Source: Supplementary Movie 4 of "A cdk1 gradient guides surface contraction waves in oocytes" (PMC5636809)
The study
Surface contraction waves are shape changes of large oocytes and embryos linked to cell cycle transitions. The authors film them in bat star (Patiria miniata) oocytes during meiosis and test which molecules generate and guide them.

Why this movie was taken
It is the inhibitor-treated counterpart of a film of an untreated oocyte. The oocyte expresses EGFP-rGBD, a fluorescent reporter of active (GTP-bound) RhoA, shown in greyscale, and is injected with Y-27632, an inhibitor of Rho-kinase (Rok), which acts downstream of RhoA. The methods give injection at about 10 min after nuclear envelope breakdown; what time zero of the clock refers to is not stated. One panel, a single confocal slice through the equatorial plane along the animal-vegetal axis. In these oocytes the nucleus lies off-centre, at the animal pole. Frame 241 x 241 µm; clock in mm:ss, 00:00 to 80:00, about 15 s per frame (from the clock and frame count).

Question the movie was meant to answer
Where and when is RhoA active during meiosis when Rok is inhibited, and does the oocyte change shape?

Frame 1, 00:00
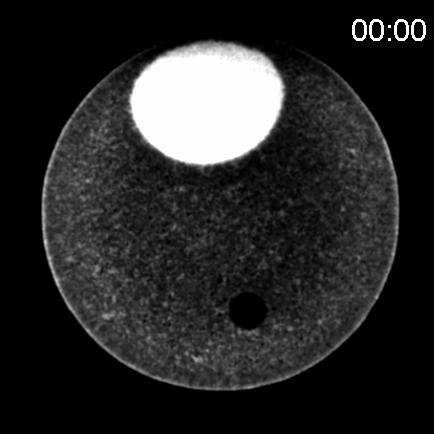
This bat star oocyte is about to carry out the very unequal divisions of meiosis, for which it keeps its giant nucleus, the germinal vesicle, against the animal pole. Normally, nuclear envelope breakdown releases the nuclear contents toward the animal side, helping set up a gradient of cdk1-cyclin B. As cdk1 activity later falls, RhoA is activated at the cortex in a travelling band. Active RhoA turns on Rok, which drives myosin II to contract actin, so the surface wave deforms the cell. Y-27632 cuts that chain below RhoA, testing whether the RhoA pattern persists without contraction.

The oocyte is still at or near the start of maturation: EGFP-rGBD remains packed in a compact, sharply edged germinal vesicle. This probably reflects nuclear accumulation of the probe rather than RhoA activity. The fainter cap facing the animal cortex has its own smooth outer edge, so it is probably nucleus lying partly out of the focal plane. The cortex already holds some active RhoA: from the animal flanks to the vegetal pole a thin, continuous rim is roughly twice as bright as the cytoplasm beneath it. This is a resting, whole-cell level with no local band, and the cell is round. The dark sphere in the vegetal cytoplasm is probably an injected oil droplet. Since Y-27632 was reportedly injected after breakdown, whether it is already present is unclear.

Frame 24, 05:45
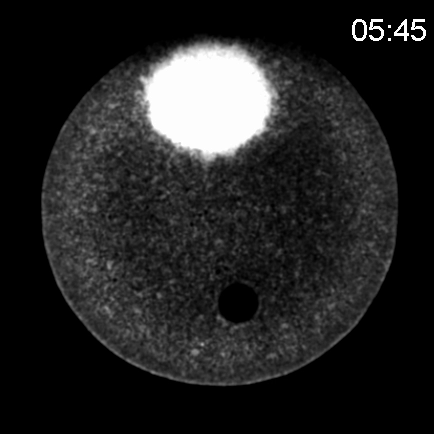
The oocyte silences its resting cortical RhoA and breaks down the germinal vesicle, committing itself to meiosis I. The rim starts to fade by about 01:30, before the nucleus visibly opens, and it fades from the animal side first. The animal flanks and equator lose half of the excess signal by about 02:15–03:15, while the vegetal pole is still about one and a half times as bright as its cytoplasm at 05:15. Both flanks do this together, and an untreated oocyte shows the same vegetal-last order, so a focus shift is an unlikely cause. Cdk1 rising from the nuclear side and inhibiting RhoA activation would fit, but cdk1 is not seen. A Rho GAP stored in the germinal vesicle, RGA-3/4, also reaches the starfish cortex after breakdown (PMC9206115), though the fading begins before visible release.

The nuclear boundary stays smooth until about 03:00. From about 03:45 it roughens and EGFP-rGBD spreads into the surrounding cytoplasm as a fuzzy halo, while the saturated core narrows from about 70 to 59 µm across. Because the core stays compact, mixing is slow and the released contents remain near the animal pole, as expected if nuclear cdk1-cyclin B is to form an animal-high gradient. In other starfish oocytes, nuclear pore disassembly lets proteins leak first, then an actin shell helps fragment the envelope (PMC7028370); neither step is resolved here. No shape change appears. If Y-27632 went in about 10 min after breakdown, this is still pre-drug behaviour.

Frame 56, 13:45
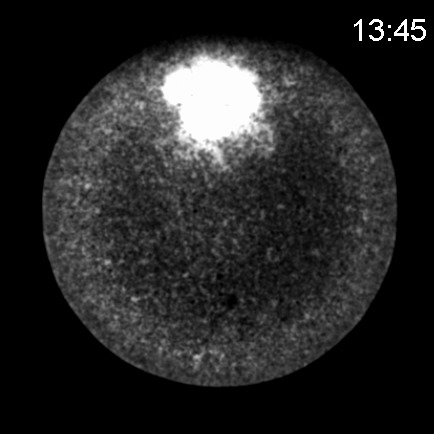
The former germinal vesicle is now dispersing its contents into the cytoplasm unevenly. Until about 08:30 the EGFP-rGBD-rich mass shrinks but stays rounded. From 09:45 a notch forms in one flank and deepens, leaving a lobed mass, and by 12:30–13:45 ragged plumes of probe spread from its vegetal side. This probably means the released nucleoplasm is being invaded by yolky cytoplasm and carried off by local flow as well as diffusion. Most of it still lies in the animal half ten minutes after breakdown began, which would let cdk1-cyclin B released with it stay animal-high, though the probe does not report cdk1 itself. Because the core is saturated, its edge understates how far the probe has already spread.

The cortex finishes silencing RhoA at the vegetal pole, the last place to go quiet: the rim there passes half-loss at about 06:00–06:30 and by about 09:45 is no brighter than the cytoplasm beneath it. The shutdown that began at the animal flanks has thus crossed the cell in several minutes, consistent with RhoA held low everywhere once cdk1 is high. Some apparent fading comes from the cytoplasm filling with released probe. The oocyte remains round. Injection would be due about now, so the quiet cortex cannot yet be credited to Y-27632.

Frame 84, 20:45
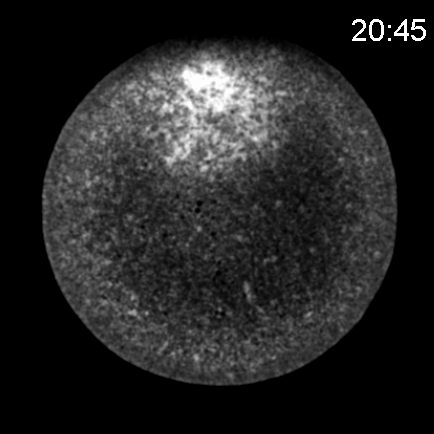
The oocyte is mixing its former nucleoplasm into the cytoplasm while keeping it in the animal half. The solid EGFP-rGBD mass becomes pitted with dark specks by 16:00–17:15, then thins to a small patch near the animal pole by 20:45. The specks are probably yolk granules or other organelles that exclude the probe, though some may simply be unmasked as saturation falls. The vegetal edge of the enriched zone barely advances, staying about 80 µm from the animal surface, so the core drains mostly into a region already reached. Slow transport through crowded yolk could explain this, as could a yolk-poor zone with more volume for the probe. Cdk1-cyclin B could likewise remain animal-high, but it is not seen here.

No cortical RhoA band appears and the oocyte stays round, as expected before cdk1 activity falls. Injection itself is not visible; even if Y-27632 is now present, there is not yet a wave against which to judge its effect.

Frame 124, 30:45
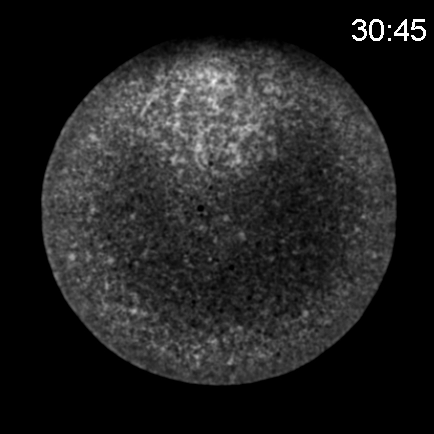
The oocyte finishes dispersing the last concentrated pocket of nucleoplasm, and the animal half settles toward a shallower, more even enrichment. The bright EGFP-rGBD core below the animal pole softens through 24:00 and has merged into a mottled dome by about 25:45–27:30, after which change is slow. The dome dims, yet its vegetal border still lies about 80 µm from the animal surface. A small soluble protein should probably cross tens of micrometres in ten minutes, so this stalled border now favours a yolk-poor former nuclear territory, with more volume for the probe, over slow transport alone. It therefore cannot be read as a cdk1 gradient or as RhoA activation.

The cortex still shows no local RhoA band and the oocyte stays round, as expected if cdk1 remains high while the meiosis I spindle, not visible here, assembles. Y-27632 should be present by the reported schedule, but its effect remains untested until RhoA is activated.

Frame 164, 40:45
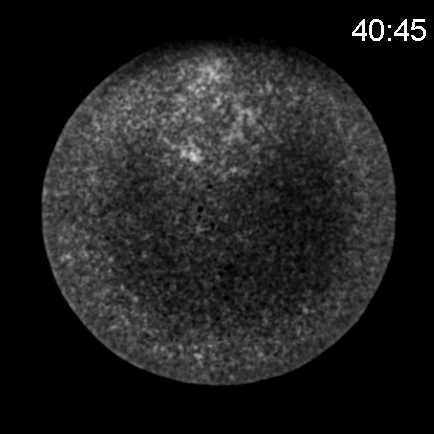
The oocyte remains in the cdk1-high stretch of meiosis I, with RhoA not yet visibly activated at the cortex. The rim is scarcely brighter than the cytoplasm beneath it along the flanks and vegetal side, no rim is traceable over the animal pole, and the cell keeps a nearly circular outline. Because RhoA should stay quiet here even without the drug, this silence still says nothing about Y-27632; an untreated oocyte is equally quiet before its wave.

Inside, the former nuclear territory keeps fading toward the level of the surrounding cytoplasm, by slow mixing or some bleaching, while its vegetal border holds between about 70 and 80 µm. A compact patch gathers just inside that border from about 32:00–34:00, is sharpest near 35:30, then loosens but persists to 40:45. It sits about 55–64 µm below the animal surface, sinking several micrometres toward the vegetal side. Being this deep, it is probably a yolk-poor pocket or nuclear remnant that holds more probe, not RhoA activity, which is expected at membranes. A second patch, about 20 µm below the animal surface, stands out as its surroundings dim; it could mark yolk-free cytoplasm around the meiotic spindle, but no spindle marker is present to test that.

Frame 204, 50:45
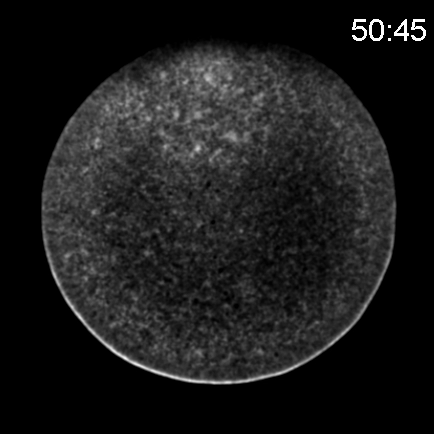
The oocyte now switches RhoA on at the vegetal cortex, starting the wave this experiment was waiting for. The rim is quiet through 45:45 and at most faintly raised at 47:30. By 49:00 EGFP-rGBD lines the vegetal pole, and by 50:45 it has brightened and spread up both flanks almost to the equator, advancing roughly 25–40 µm per minute.

This pole-first order fits cdk1 activity falling at the end of meiosis I: the vegetal side, with least cdk1, would be released first from inhibition of the RhoA activator Ect2. Neither protein is seen here. Activity still fills a continuous vegetal cap because the pole has not yet switched off, so a travelling band has not formed.

If Y-27632 is acting as intended, RhoA activation does not need Rok. The oocyte stays nearly round, with at most slight straightening of a vegetal flank, consistent with blocked contraction, though the wave is still early. The animal cortex remains quiet, and no polar body is visible.

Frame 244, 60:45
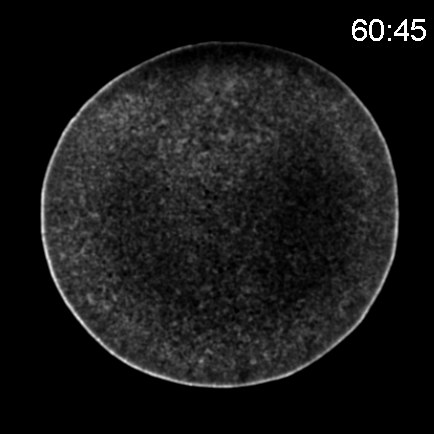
The oocyte carries RhoA activation from the vegetal cap to the animal pole but does not switch it off behind the front. EGFP-rGBD passes the equator by 52:30, lines both animal shoulders by about 54:00–55:45 and closes a thin, weak rim over the animal pole by about 57:30. The front moves at roughly 35 µm per minute up the flanks and slows to about 20 near the pole. This order fits cdk1 inhibition lifting last where cdk1 is highest.

The vegetal cortex, lit since about 49 min, dims only slightly by 55:00, and its rim then stays about three times as bright as the cytoplasm beneath it through 60:45, so activity becomes a sheet over nearly the whole cell. In the untreated film the front travels at a similar pace, but each place is active for only about 1.5–2.5 min, which gives a narrow band. If Y-27632 is acting as intended, Rok is not needed to launch or guide the wave but is needed for its rear. A plausible reason is negative feedback from Rok-driven contraction; myosin inhibits Rho in some motile cells (PMC8484676).

The oocyte shows only modest flattening: one animal shoulder sinks about 2–3 µm and a vegetal flank straightens, with no travelling constriction, whereas the untreated cell visibly distorts as its band passes. A probe-poor layer under 10 µm deep becomes evident beneath the animal cortex from about 55:45, as the subcortical patch fades. The untreated oocyte forms a similar zone, so Rok-driven contraction is probably not required for it; its nature is unresolved. No polar body is visible.

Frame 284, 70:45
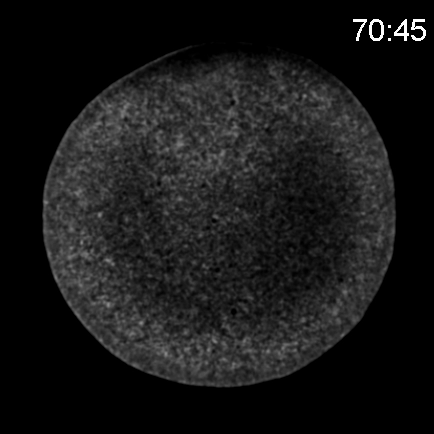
The oocyte shuts RhoA off over its whole surface within a few minutes, returning to a quiet cortex as it presumably heads into meiosis II. The EGFP-rGBD rim is still bright on the flanks and vegetal side at 62:30, drops sharply by 64:00–65:45 and is nearly gone by 69:00. Cytoplasmic EGFP-rGBD rises by about a fifth as the rim fades, so bleaching is not the cause; probe is leaving the cortex and returning to the cytoplasm.

Activation travelled from the vegetal pole over about nine minutes, but shutdown does not retrace it. The animal shoulders pass half-loss near 63:15, the equator and vegetal pole near 64:00–64:45, so the last region to switch on is among the first to switch off. The vegetal pole has been active for about 16 min, the equator about 12 and the shoulders 8–9. A signal acting almost everywhere at once, slightly earlier on the animal side, explains this better than a local timer started by the front. Cdk1 rising again and suppressing Ect2 is one candidate, with slow RhoA-inactivating GAPs another; neither is seen.

The flattened animal shoulder persists to 70:45 after RhoA activity has ended, so it probably is not maintained by active Rho-driven contraction. No polar body is visible in this plane. This is weak evidence about Rok, because the untreated RhoA film shows a dented animal pole but no clear polar body either, and in other work blebbistatin weakened the surface wave without abolishing polar body formation (PMC6264906).

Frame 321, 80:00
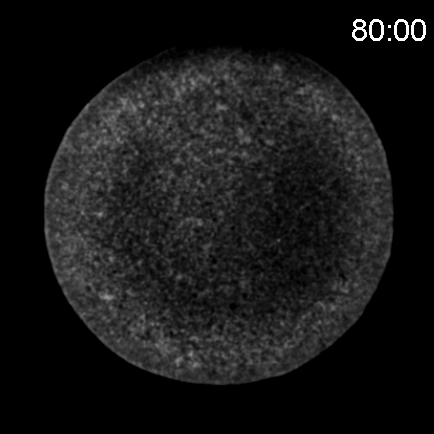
The oocyte stays in a low-RhoA state to the end of the film, presumably in meiosis II. EGFP-rGBD at the cortex is back to its level before the wave, hardly above the cytoplasm, and no second wave begins by 80:00. This is probably too early for meiosis II exit, so its absence cannot be attributed to Y-27632.

The flattened animal shoulder rounds up steadily from about 71:00–72:00, regaining roughly 1.5 µm of the 2–3 µm it had lost, while the vegetal flank keeps its slight straightening. Over the same minutes the cell narrows by about 2 µm at the equator. With RhoA already off, opposite changes at shoulder and equator look more like passive rounding of a tense cortex than a simple shift in focal plane, although some focal drift cannot be excluded. The probe-poor layer beneath the animal cortex becomes hard to see, and the former nuclear territory blends further into the cytoplasm, its vegetal border now hard to trace, which suggests continued mixing.

Overall, this oocyte fires one vegetal-to-animal RhoA wave with little contraction and no visible polar body. Set beside the untreated film, the front is preserved while the trailing edge and most of the shape change are lost. If Rok is inhibited as intended, RhoA patterning does not need Rok-driven contraction to start or travel, but its prompt shutoff does need Rok or something downstream of it.

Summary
The oocyte uses falling cdk1-cyclin B activity to time cortical RhoA activation. Nuclear contents released near the animal pole are thought to keep cdk1 higher there, so the vegetal cortex escapes inhibition first. Active RhoA normally engages Rok and myosin II to contract the cortex; Y-27632 should block that step. The cortex starts with a resting rim of active RhoA, which fades from the animal flanks at about 02:00 to the vegetal pole by about 09:45. The germinal vesicle breaks down from about 03:45, and its EGFP-rGBD disperses through the animal half until about 27:30, leaving a faint enrichment. The cortex then stays quiet through 45:45, as expected while cdk1 is high. RhoA switches on at the vegetal pole between 47:30 and 49:00, spreads past the equator by 52:30 and reaches the animal pole, weakly, by about 57:30. Instead of switching off behind the front, it stays on over nearly the whole cell, then shuts off almost together between 62:30 and 69:00 and stays low to 80:00. The oocyte flattens modestly but shows no travelling constriction and no visible polar body. Cdk1, Rok and myosin are inferred, not seen.

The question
Largely answered. RhoA is active in one vegetal-to-animal wave from about 48 to 58 minutes, then shuts down almost globally. The 40:45 frame shows the quiet cortex, 49:00–57:30 the spread, 60:45 the persistent rim and 80:00 the return to quiet. The shape answer is also visible: the 60:45 outline has a flattened animal shoulder and vegetal flank, partly persisting at 80:00, but no strong contraction. The untreated film (Supplementary Movie 3) shows what changed. Its front takes about 6–7 min against about 9 here and moves at a similar pace along the flanks. Each place there is active for only about 1.5–2.5 min, against 8–16 min from the shoulders to the vegetal pole here, and the cell's width-to-length ratio falls from 0.98 to 0.89, while here it hardly changes. So Rok appears dispensable for starting and guiding the wave but needed for its narrow trailing edge and for contraction. This compares one oocyte with one; replicates and a check that Rok was inhibited are still needed.

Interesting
1. With Rok inhibited, RhoA turns on as a sweep but stays on until an almost simultaneous shutdown, slightly earlier on the animal side. Rok-dependent contraction may normally feed back to end RhoA activity, while a later, more uniform signal, such as cdk1 rising again or GAP activity, ends it here. Confident about the pattern, less so about the cause. Kymographs with a cdk1 sensor, and blebbistatin beside Y-27632, would test whether myosin supplies the feedback.

2. Before and during nuclear breakdown, the resting RhoA rim disappears from the animal flanks first and the vegetal pole last, over about four minutes at half-loss, and the untreated oocyte shows the same order. This could be cdk1 rising from the nuclear side. Confident about the order; the cause is a guess. A cdk1 sensor and an Ect2 that cdk1 cannot inhibit would test it.

3. The former nuclear territory keeps a vegetal border about 70–80 µm from the animal surface long after the probe should have mixed. It may be yolk-poor cytoplasm with more room for probe. The border is clear; the cause is a guess. An inert dextran and a yolk marker would separate volume from binding or slow transport.

4. The flattened shoulder persists after RhoA activity, then recovers steadily from about 71:00. This could reflect residual Rok or other myosin activation followed by slow cortical relaxation, though focal shift may contribute. Low confidence. A dose series, phospho-myosin staining and three-dimensional imaging would help.

